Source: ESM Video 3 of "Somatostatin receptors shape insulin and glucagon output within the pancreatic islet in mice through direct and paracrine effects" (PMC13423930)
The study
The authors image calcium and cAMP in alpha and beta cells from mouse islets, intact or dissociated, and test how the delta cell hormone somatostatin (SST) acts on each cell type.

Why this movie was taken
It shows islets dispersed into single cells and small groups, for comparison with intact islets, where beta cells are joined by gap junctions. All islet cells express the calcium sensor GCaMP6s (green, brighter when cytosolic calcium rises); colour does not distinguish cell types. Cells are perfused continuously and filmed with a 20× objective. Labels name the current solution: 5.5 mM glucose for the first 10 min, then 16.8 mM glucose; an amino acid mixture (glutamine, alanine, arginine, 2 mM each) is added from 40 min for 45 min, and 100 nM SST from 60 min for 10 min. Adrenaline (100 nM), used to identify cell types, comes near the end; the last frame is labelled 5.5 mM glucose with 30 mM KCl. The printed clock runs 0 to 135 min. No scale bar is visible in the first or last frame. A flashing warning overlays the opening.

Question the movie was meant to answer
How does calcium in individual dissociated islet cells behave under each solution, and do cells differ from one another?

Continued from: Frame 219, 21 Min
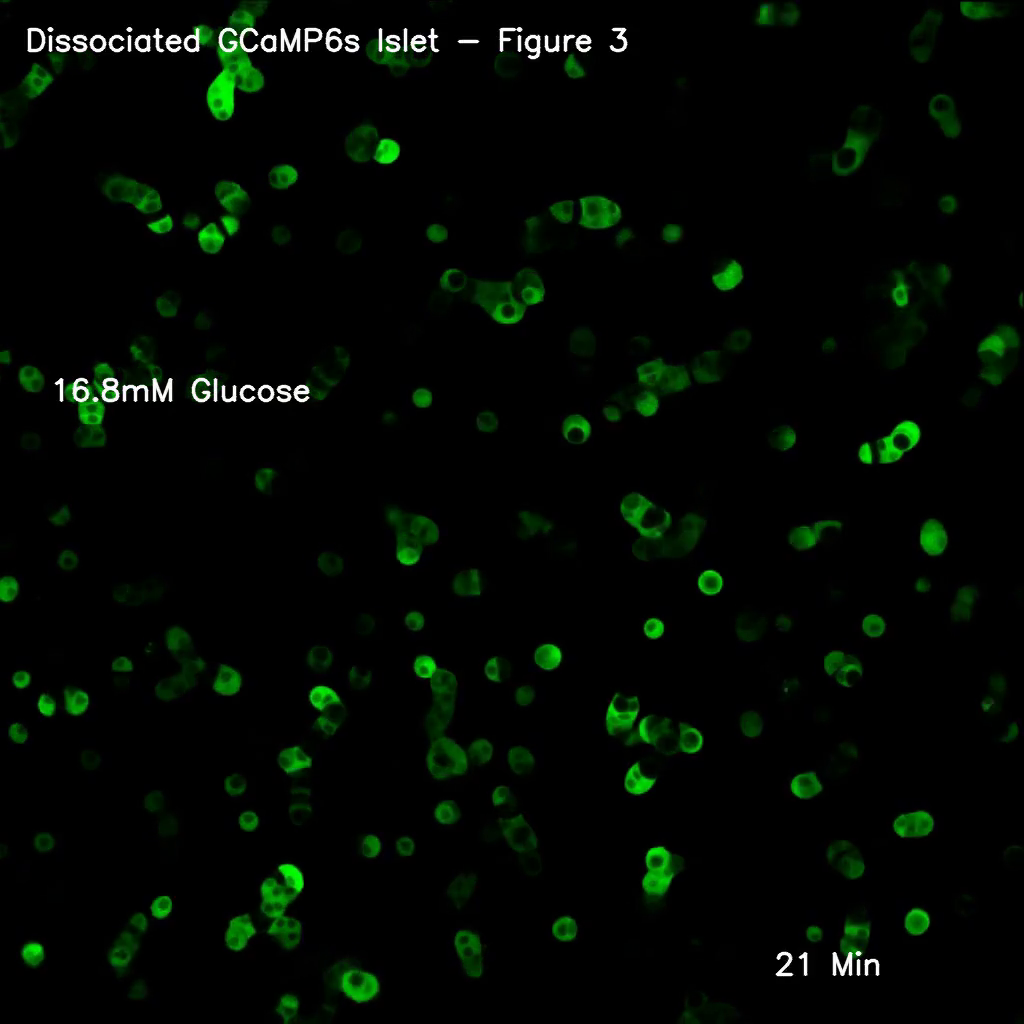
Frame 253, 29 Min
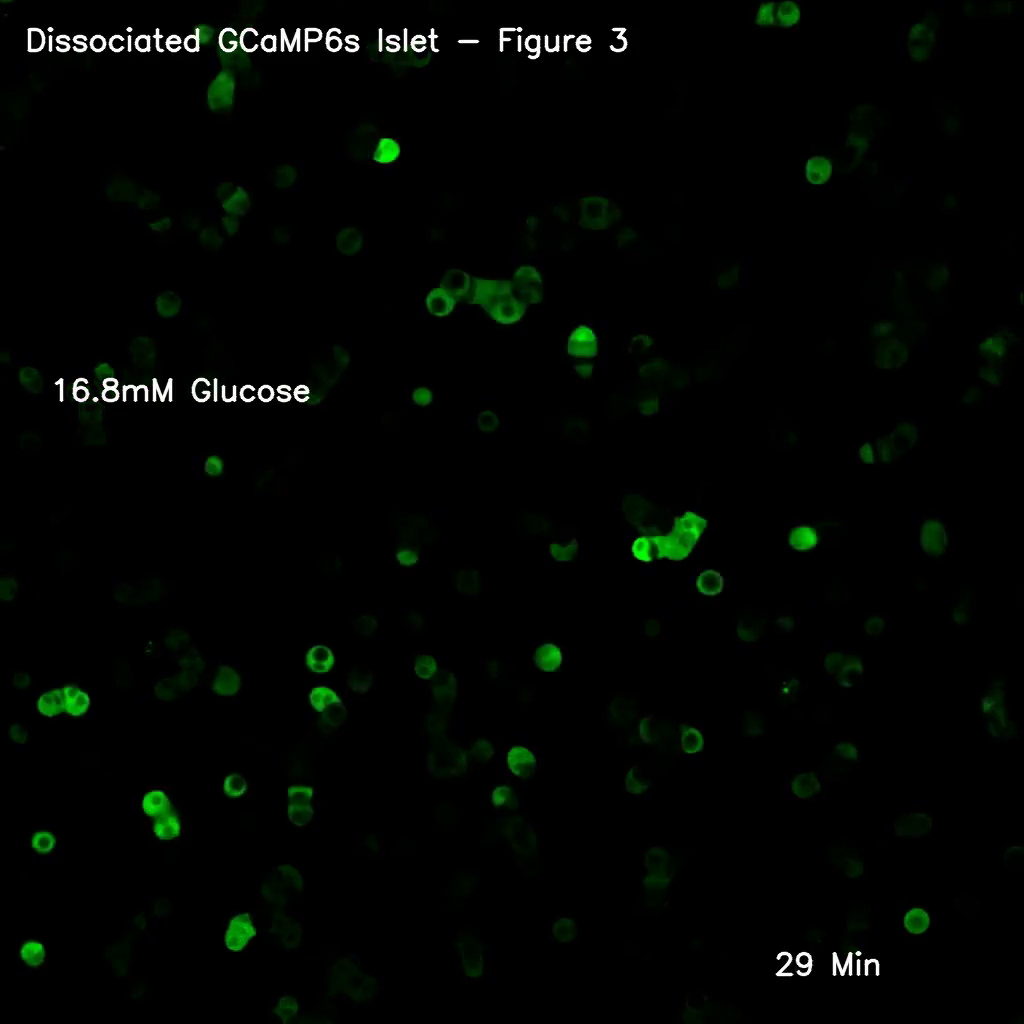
Individual beta cells are probably moving from their first-phase response into asynchronous slow oscillations: most have lowered their calcium at unchanged 16.8 mM glucose, but some now fire again. The clearest case is one cell group that falls by 22 min, rises strongly at 25 to 26 min and falls by 28 min. A lone cell also falls and re-rises around 26 min, and a two-cell group peaks partly at 25 min and fully at 29 min. These are the repeats I was waiting for, though one or two per group cannot establish a period. In other mouse beta cells, minute-scale cycles reflect metabolic swings in K-ATP conductance plus calcium-dependent potassium currents.

Within one touching cluster, the upper pair fades before the lower cells fire at 28 min, when the pair brightens only partly, so coupling looks weak. A few single cells stay raised throughout, which argues against bleaching or lost focus and suggests beta cells differ in how they sustain calcium entry.

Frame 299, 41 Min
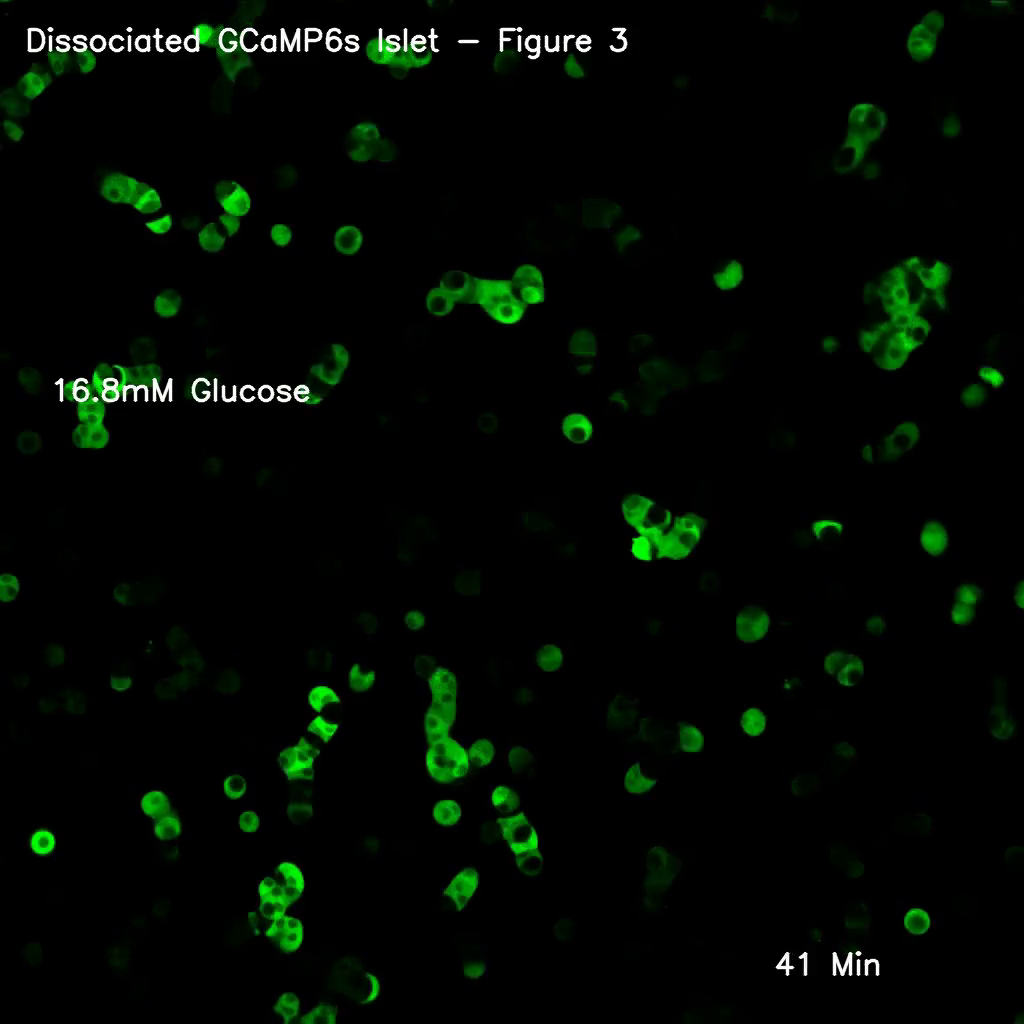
Beta cells have probably settled into slow calcium oscillations at unchanged 16.8 mM glucose, with each cell or group keeping its own rhythm. A columnar group and a large distant cluster are raised at 35 min, low at 37 and 39 min, and raised again at 41 min. A touching trio does nearly the reverse: raised at 31, low at 33 and 35, raised at 37 and 39, low at 41. These returns suggest cycles of roughly six minutes, though some lone cells change faster and others stay raised. In other beta cells, such cycles come from metabolic swings in K-ATP conductance.

Several groups rise and fall as units, so I understated residual coupling; gap junctions probably still synchronise them. It remains patchy: in one chain the lower stack fires at 39 min, then the upper cells at 41 min.

More groups are active together at 41 min. This could be chance overlap or early amino acid action, but the label still names glucose alone.

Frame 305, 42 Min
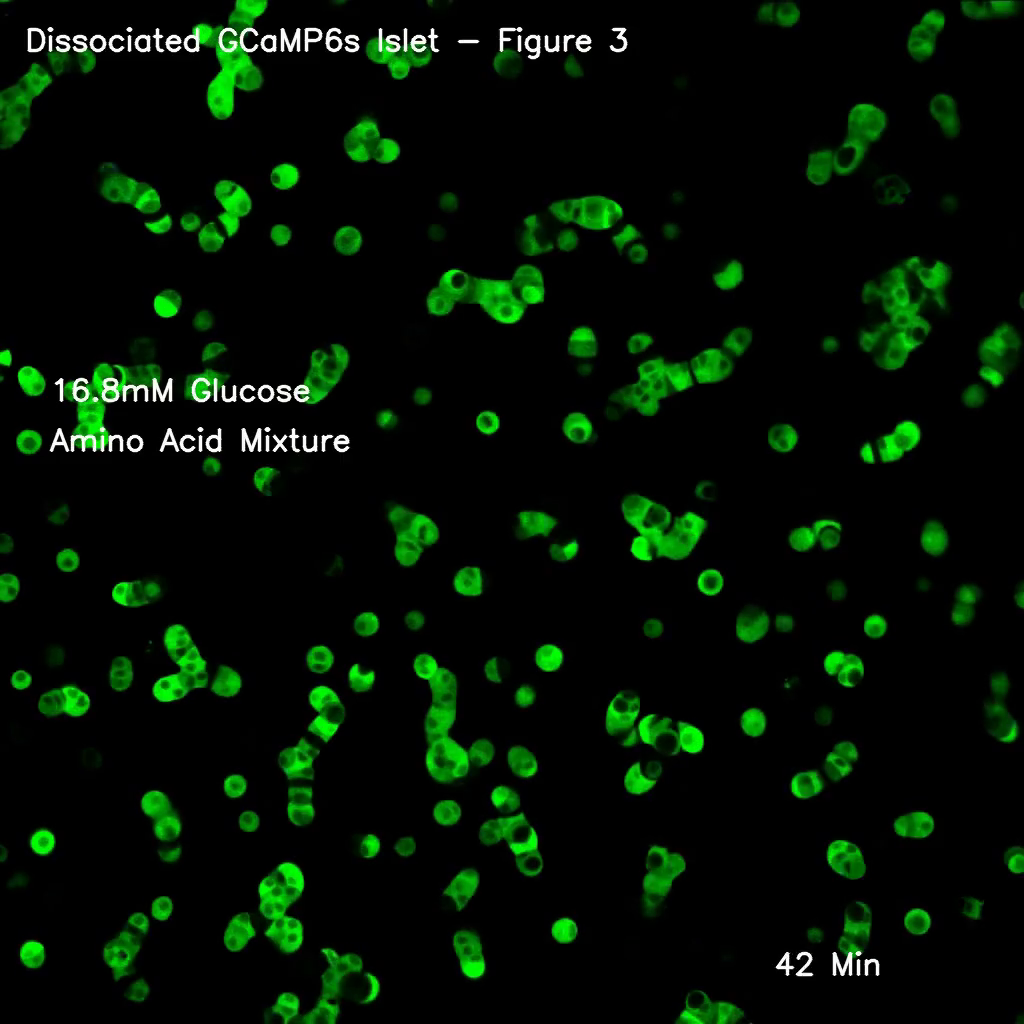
Most of the resting cells, probably beta cells with some alpha cells, raise calcium together as the amino acids arrive, overriding their separate rhythms. The raised share of cells and groups goes from about two fifths to nine tenths within a minute, including isolated cells and distant groups, with no wave between them, so a shared stimulus fits better than coupling. The rise starts about half a minute before the label appears. Since the mixture was due at 40 min, the label probably trails the solution, making early amino acid action at 41 min more plausible.

Arginine probably depolarises cells by carrying positive charge inward, and alanine by entering with sodium. With K-ATP channels already largely closed by glucose, small currents could open voltage-gated calcium channels. About fifteen regions, including part of the beaded chain, dip near 41.5 to 42 min and then recover as if their falling phase was cut short; the long column simply keeps rising.

Cells already raised gain little, arguing against a gain change. Alpha cells also respond to amino acids, so recruitment alone cannot identify cell type.

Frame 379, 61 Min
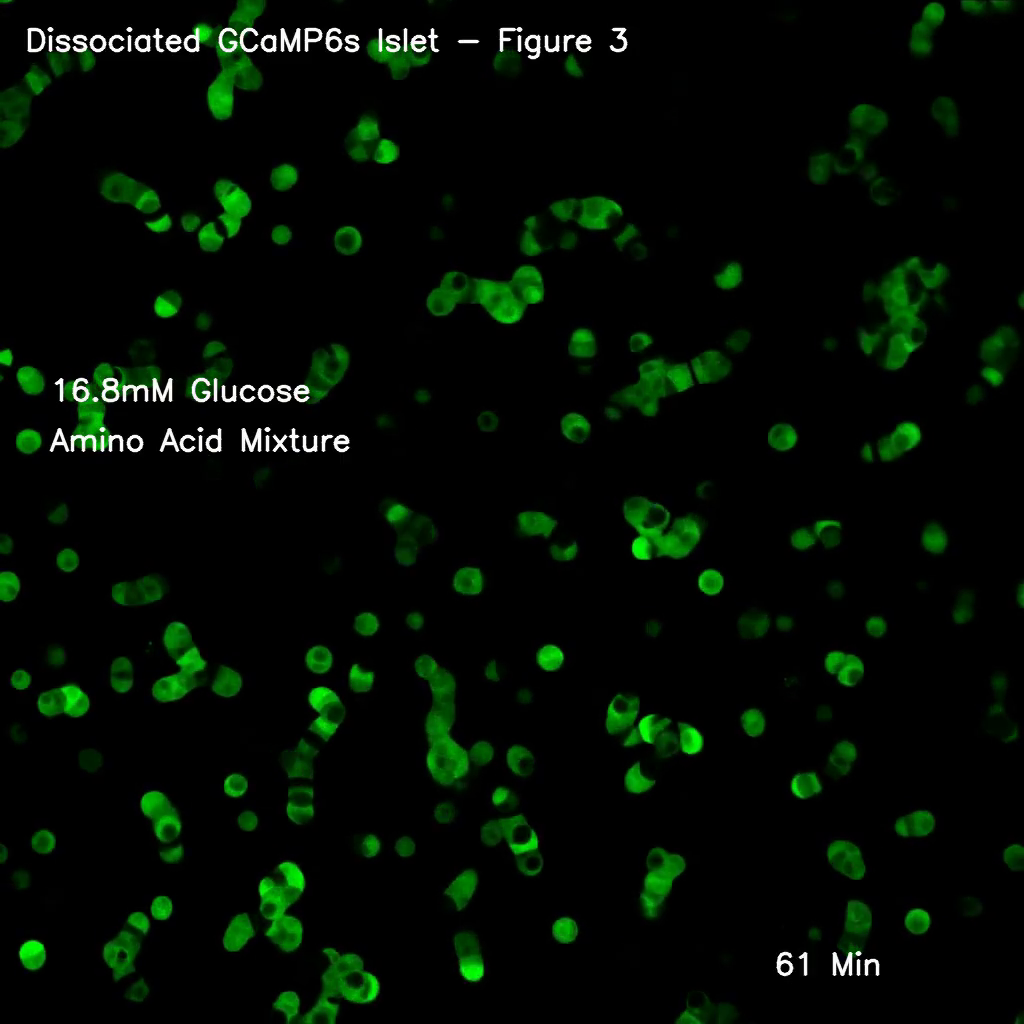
Most of the beta cells, probably, hold calcium raised under high glucose plus amino acids, replacing their slow oscillations with a declining plateau. Arginine and sodium-linked alanine entry probably keep the membrane depolarised, so the troughs in the earlier cycles rarely appear. The plateau falls to roughly three quarters of its peak by 49 min, then more slowly to about 60% by 60 min, which could reflect calcium-channel inactivation, pumping and some bleaching. It isn't universal: several small cells switched on by the amino acids fall back within five to eight minutes, and one lone cell switches off by 51 min, returns by 53 min and is off again at 61 min.

Between 58 and 61 min, a scattered minority drops faster: a two-cell group, part of a chain, a ring-shaped single cell and several groups near the edges. In one touching trio, the lower cells fall while the upper one stays raised, again suggesting patchy coupling.

SST was due at 60 min, but the population is declining no faster than during the preceding minutes and no SST label shows. These drops are more likely spontaneous troughs than a shared SST effect, though early action on single groups cannot be excluded.

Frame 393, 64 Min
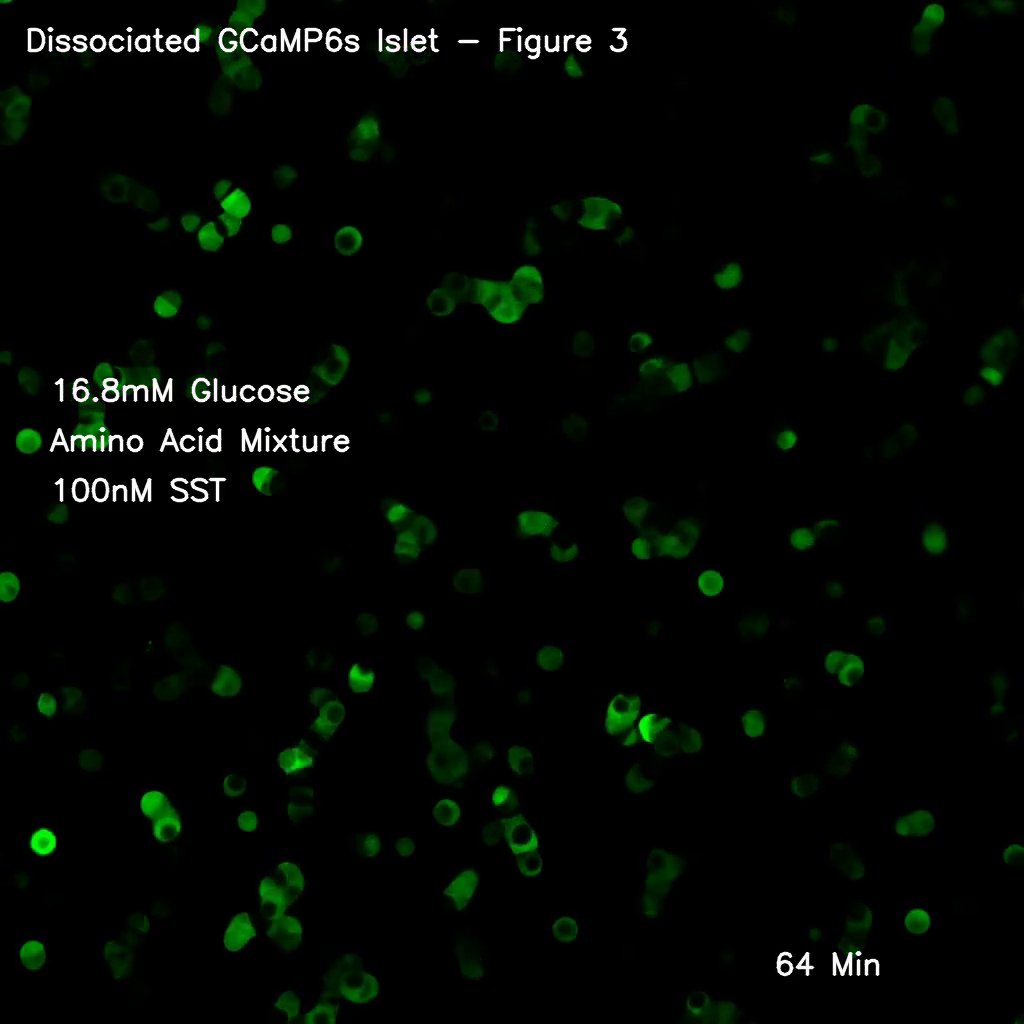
Many of the cells, probably mostly beta cells, now lower their cytosolic calcium as SST arrives, despite unchanged glucose and amino acids. SST receptors act through Gi. GIRK potassium channels are the traditional explanation, but in mouse islets SST hyperpolarised beta cells and lowered calcium largely without GIRK, by stimulating the electrogenic sodium-potassium pump [PMC9617941]; either would repolarise the membrane against the amino acid drive. A branched group and the large distant cluster fall by 62 min, as the SST label appears; most of the shared fall comes between 63 and 64 min, when about 60% of cells and groups drop below half of their earlier signal. Isolated cells fall as often as touching ones, so gap junctions are not required.

The response is strikingly mixed. About one in six cells or groups keeps most of its signal, perhaps with fewer receptors or stronger depolarisation, while a few cells rise. One lone cell becomes among the strongest by 64 min, arguing against bleaching or a general loss of signal. Persistence cannot identify cell type, since alpha cells also carry SST receptors.

The trio's lower cells, which I offered as possible early SST targets, rise again by 63 min, so their fall was more likely a spontaneous trough.

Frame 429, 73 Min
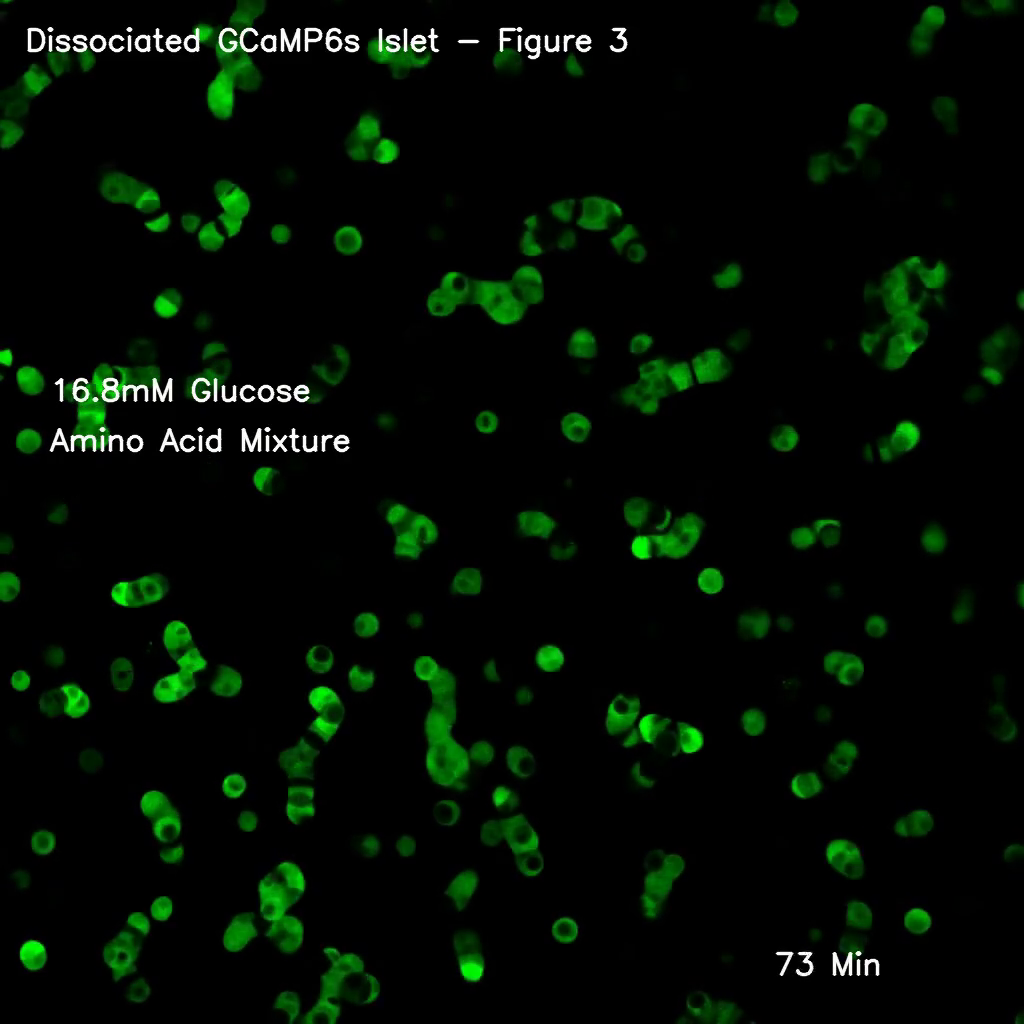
The cells, probably mostly beta cells, partly escape SST inhibition and then regain strong calcium entry as SST leaves. Cytosolic calcium reaches a low at about 65 to 66 min, near 40% of the pre-SST population signal, but by 67 min the large distant cluster and a long column are recovering, and by 70 to 72 min the typical cell or group is back to about two thirds with SST still labelled. Receptor desensitisation, or a sodium pump that slows as it lowers internal sodium, could allow this, with glucose and amino acids still depolarising the membrane.

Some groups pulse rather than simply recover. One clump is low at 66 to 67 min, raised at 69, low by 72 and raised at 73, while a chain's lower cells cycle differently. This fits SST tipping the amino acid plateau back toward oscillation; SST starts calcium oscillations in mouse islets held depolarised with glucose and tolbutamide [PMC9617941].

When the SST label disappears, the population climbs steeply by 73 min: the clump, a branched group and a previously weak group become strong, fitting relief of Gi signalling. The branched group was already rising at 70 to 72 min, so escape or a lagging label may contribute. The lone cell strongest at 64 min fades by 70, so its rise was transient.

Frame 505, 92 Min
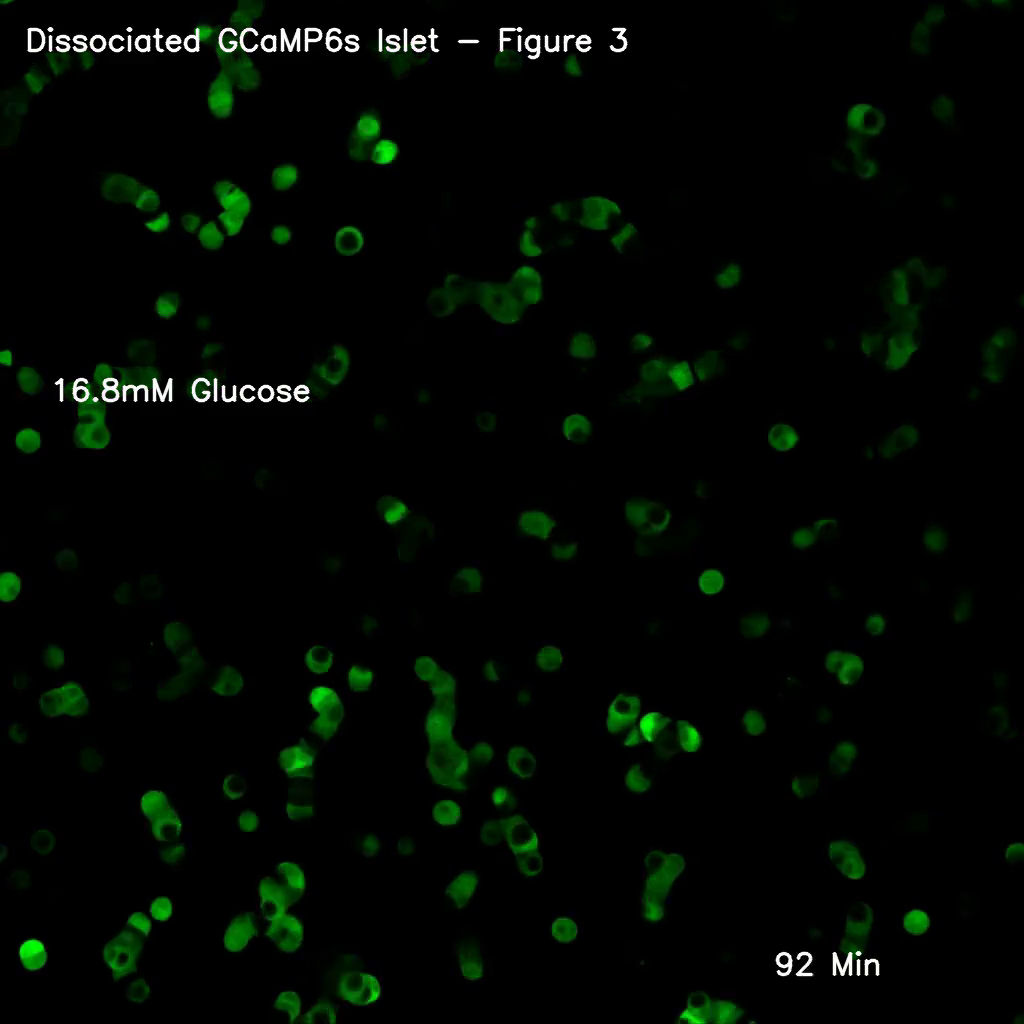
The cells, probably mostly beta cells, first overshoot as SST inhibition lifts and later lose their extra depolarising drive as the amino acids wash out. The population signal peaks at 75 min, slightly above its pre-SST level, sinks by about a third by 78 min and then settles on a lower plateau. The peak fits removal of Gi inhibition while glucose and amino acids persist; channel inactivation or calcium-activated potassium currents could produce the sag.

Most are still raised at 89 min; by 92 min, with the amino acid label gone, the branched group, a short two- or three-cell row and several lone cells are nearly dark, and the large distant cluster is weaker. Isolated cells fall too, so a shared cause fits: less inward current from arginine and sodium-linked alanine entry. The long column and several single cells stay raised, so glucose alone probably still sustains them, or they are in an active phase; this also argues against bleaching.

Many groups pulse on the plateau. The row dips at 76 min and the branched group around 79; one clump's lower cells cycle repeatedly, low at 83 and again at 92, while its top cell stays raised, showing patchy coupling. Since pulsing outlasts SST, my view that SST tipped the plateau toward oscillation is less secure; the amino acid effect may simply have waned.

